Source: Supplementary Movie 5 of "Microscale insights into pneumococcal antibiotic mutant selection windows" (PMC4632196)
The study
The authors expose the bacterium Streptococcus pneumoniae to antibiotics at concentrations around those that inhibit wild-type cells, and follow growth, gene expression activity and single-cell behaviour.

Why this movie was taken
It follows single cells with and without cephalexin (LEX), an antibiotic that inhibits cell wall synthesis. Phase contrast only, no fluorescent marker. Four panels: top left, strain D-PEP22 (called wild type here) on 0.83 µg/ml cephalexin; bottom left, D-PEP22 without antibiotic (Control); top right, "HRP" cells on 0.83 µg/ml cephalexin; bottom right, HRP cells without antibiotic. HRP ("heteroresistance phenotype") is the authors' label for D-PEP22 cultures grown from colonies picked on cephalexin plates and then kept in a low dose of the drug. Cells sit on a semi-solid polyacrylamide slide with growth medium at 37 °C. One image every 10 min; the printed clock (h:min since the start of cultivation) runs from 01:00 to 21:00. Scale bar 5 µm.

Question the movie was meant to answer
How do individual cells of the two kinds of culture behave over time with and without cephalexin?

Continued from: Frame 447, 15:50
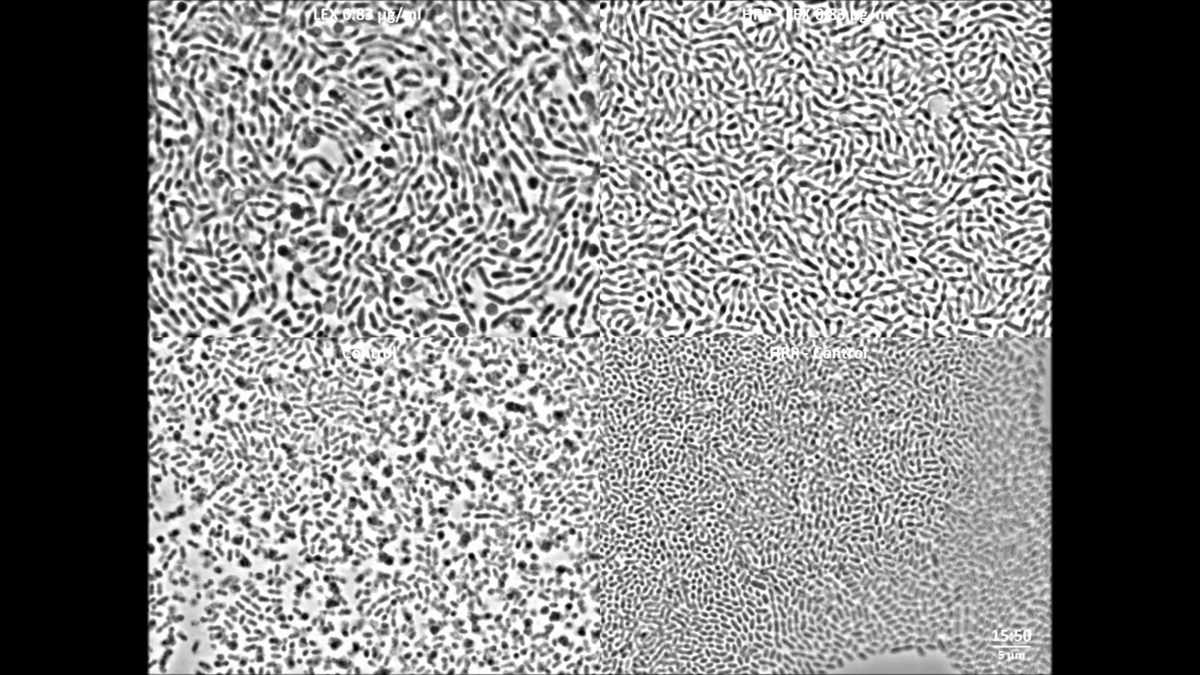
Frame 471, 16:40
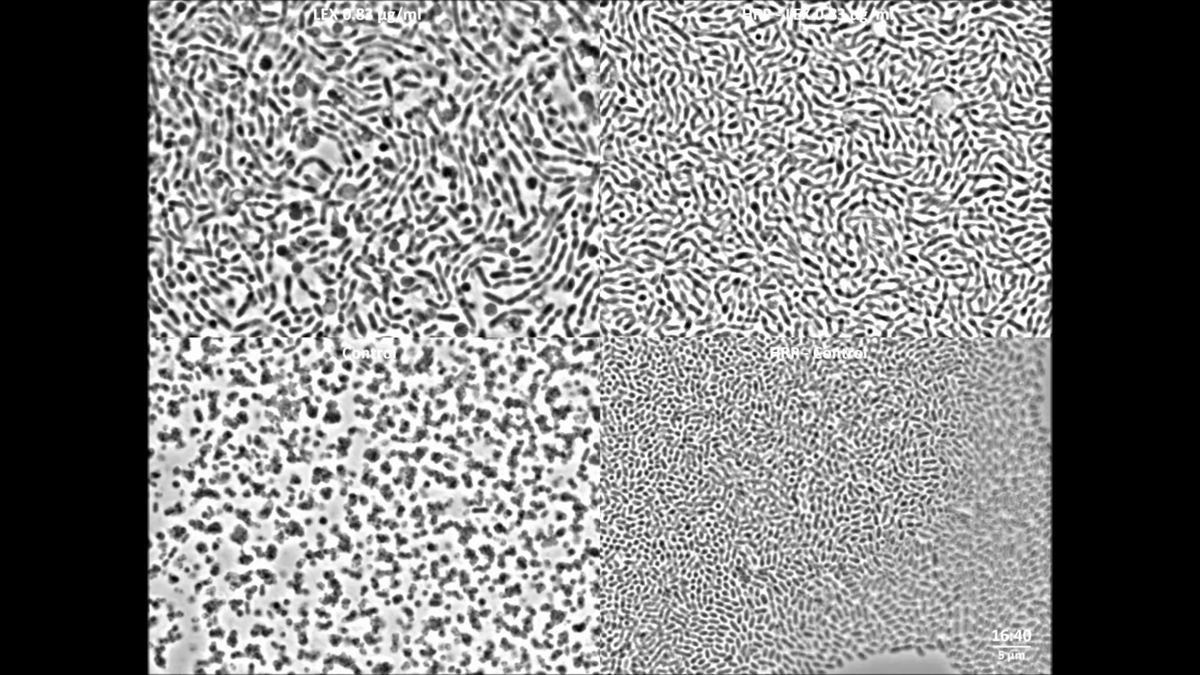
The drug-free wild-type colony collapses into scattered clumps. The last patches of separate, aligned oval cells mostly disappear by about 16:20, leaving knobbly clusters of small, rounded bodies; change then slows, probably because few intact rows remain. The clusters form where flat single cells lay, so cells or their remnants keep drawing together, and the number of cells lost cannot be read from the gaps. Autolysis remains the likely cause: LytA could weaken walls so cells round up, while released DNA and wall material glue them together. Dark contrast does not show that they are alive.

Wild-type cells on cephalexin change far less: a few gaps widen, and many grey spheres persist. They came to rest only at about 12:30, nearly six hours after the controls, so their slower decline may reflect later growth arrest rather than protection. HRP cells on drug show only a couple of pale bodies, and the HRP control stays packed, extending its contrast with the wild-type control.

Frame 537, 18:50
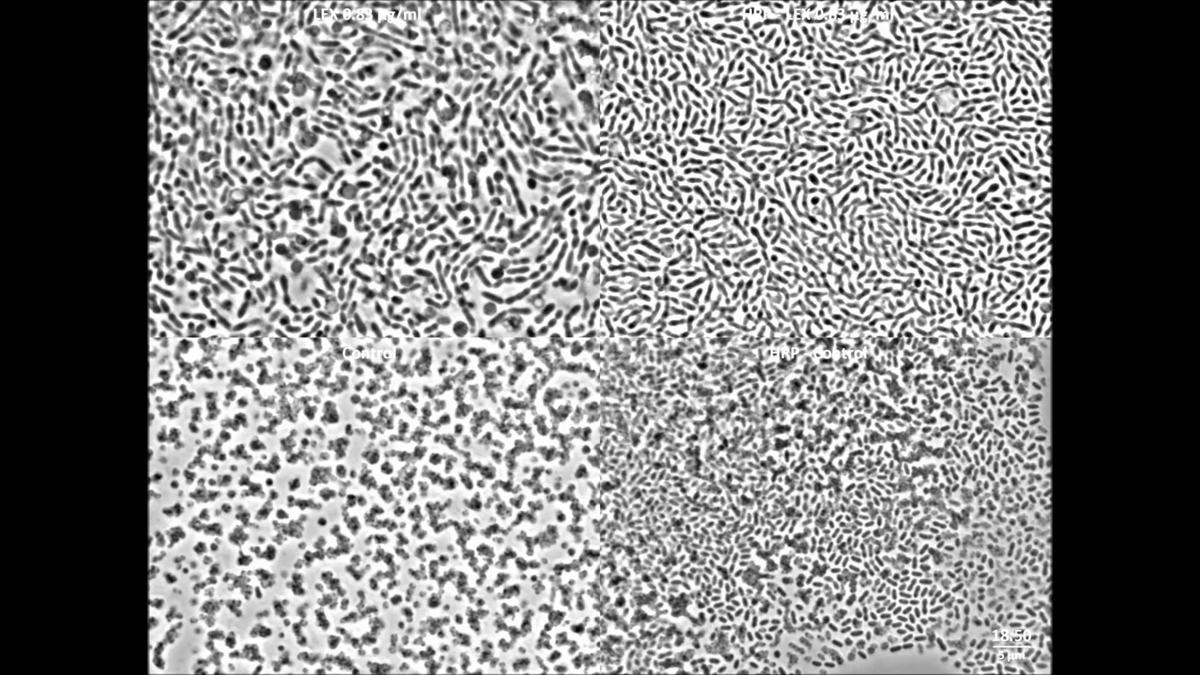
The drug-free HRP population now enters the same late breakdown as the wild type, so these cells probably keep a working self-destruction programme. A few dark, irregular clumps grow among the aligned cells from about 17:20. They multiply quickly after 18:20, and by 18:50 much of the colony is knobbly clusters beside patches of intact ovals. LytA weakening the walls of starved cells, with released DNA or wall material sticking remnants together, remains a probable but untested cause. Toward the margin, the blurred, crowded layer opens into separate, resolvable cells. Loss of stacked cells would explain this and fits the suspected layering, though refocusing could contribute.

The onset trails the wild-type control by roughly three hours, although both came to rest at nearly the same time, so my suggestion of a lower autolytic tendency now looks more like a delay, and is a weaker explanation for HRP drug tolerance.

HRP cells on drug stay largely intact, perhaps slightly better separated. Wild-type cells on drug keep their spheres and lose a few more neighbours, while the wild-type control's clumps barely change.

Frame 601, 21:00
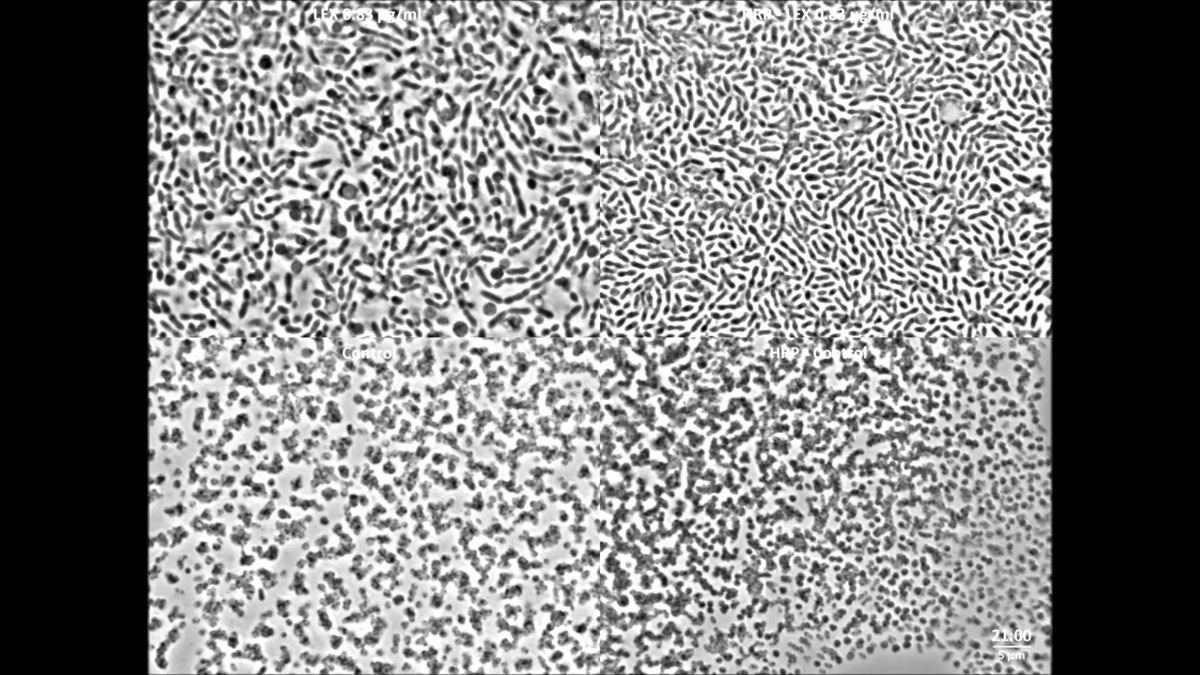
Starved drug-free HRP cells complete their late breakdown. Clumps spread through the last patches of ovals until about 20:00, then change slows, leaving a colony like the collapsed wild-type control. In the thin marginal layer, ovals become small, rounded bodies that mostly stay apart. Rounding therefore needs no clumping, and contact between crowded neighbours probably decides whether remnants stick together. LytA cutting the wall remains the likely but untested cause.

HRP cells on drug mostly keep their shape, but gaps widen and smudgy grey remnants appear among them, so late losses are beginning there too. They went on shifting for more than two hours after the HRP control had come to rest, so later starvation of a thinner, slower-filling population is a simple reason for escaping collapse so far. Wild-type cells on drug thin out gradually, with persistent spheres; the one near the lower edge has now lasted about ten hours.

Overall, HRP improves early survival on cephalexin without preventing division defects or eventual decline. The movie cannot show whether this tolerance is genetic. Slower early expansion without drug hints at a growth cost, but one field cannot prove it.

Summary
Pneumococci lengthen and divide by building peptidoglycan at midcell, and cephalexin inhibits the PBPs that cross-link it. At 01:00 all four populations are intact. On the drug, wild-type cells keep growing but divide poorly: they become rods, lemons and spindles, and most lyse between about 02:50 and 04:50. Two lineages that still form constrictions survive, although close neighbours, and in one case the sister cell, of their founders lyse. They multiply as chains with a net doubling time of about 70 min. Joined by chains from outside the field, they cover over 90% of it by about 09:40, while some members keep lysing or rounding into grey spheres.

HRP cells on the drug grow with only scattered losses, first seen at about 04:20, and with neighbouring colonies fill their field by about 07:00, although as longer, thicker, chained cells with a few swollen ones. Without drug, both populations form dense layers of short cells that come to rest by about 07:00, probably starved or acidified. Wild-type controls break down from about 14:30 and HRP controls from about 17:20, leaving clumped, rounded remnants, probably through LytA autolysis.

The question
The movie answers this partly. The early drug response is clear: between 01:00 and 06:30 most wild-type cells on cephalexin deform and lyse while a minority grows into chains, whereas HRP cells divide into a near-confluent layer with little death. By about 09:40 wild-type survivors have also nearly filled their field, so the cultures differ mainly in the fraction surviving and the delay before regrowth. Without drug, both grow as short cells, stop, and later collapse (15:50 and 21:00).

The movie does not settle whether HRP tolerance is genetic or physiological. Early HRP colonies expand more slowly without drug than the wild type (area doubling about 38 against 29 min), which hints at a growth cost. Each panel has few founders and one field, colonies enter from outside, and layering later hides growth.

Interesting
First, wild-type cells on drug become grey spheres; one forms from a long rod within ten minutes and lasts from 11:10 to 21:00. They could be spheroplasts or other wall-deficient cells that might regrow after the drug is gone. The persistence is clear; their viability is unknown. Membrane-potential and wall dyes, followed by drug washout, would test this.

Second, early wild-type survivors are those that still constrict, and in one pair a cell founds a chain while its sister swells into a spindle and lyses at about 04:00. Septal PBP activity may therefore sit near a survival threshold that chance pushes cells across, since a variant inherited by both sisters would not explain opposite fates. I am confident of the divergence, but not of its cause. Fluorescent D-amino acids and tagged PBP2x, tracked from before drug exposure, could show whether septal synthesis predicts fate; sequencing and re-exposing survivors would separate mutation from chance.

Third, drug-free colonies collapse while confluent drug-treated HRP cells mostly keep their shape. Tolerant cells may autolyse less on drug, or a thinner population may simply starve later; the drug-treated HRP cells came to rest only at about 09:20, which favours the second. The contrast is clear, the cause uncertain. Comparing lytA deletion mutants, with fresh medium or buffered pH and matched density, would help.

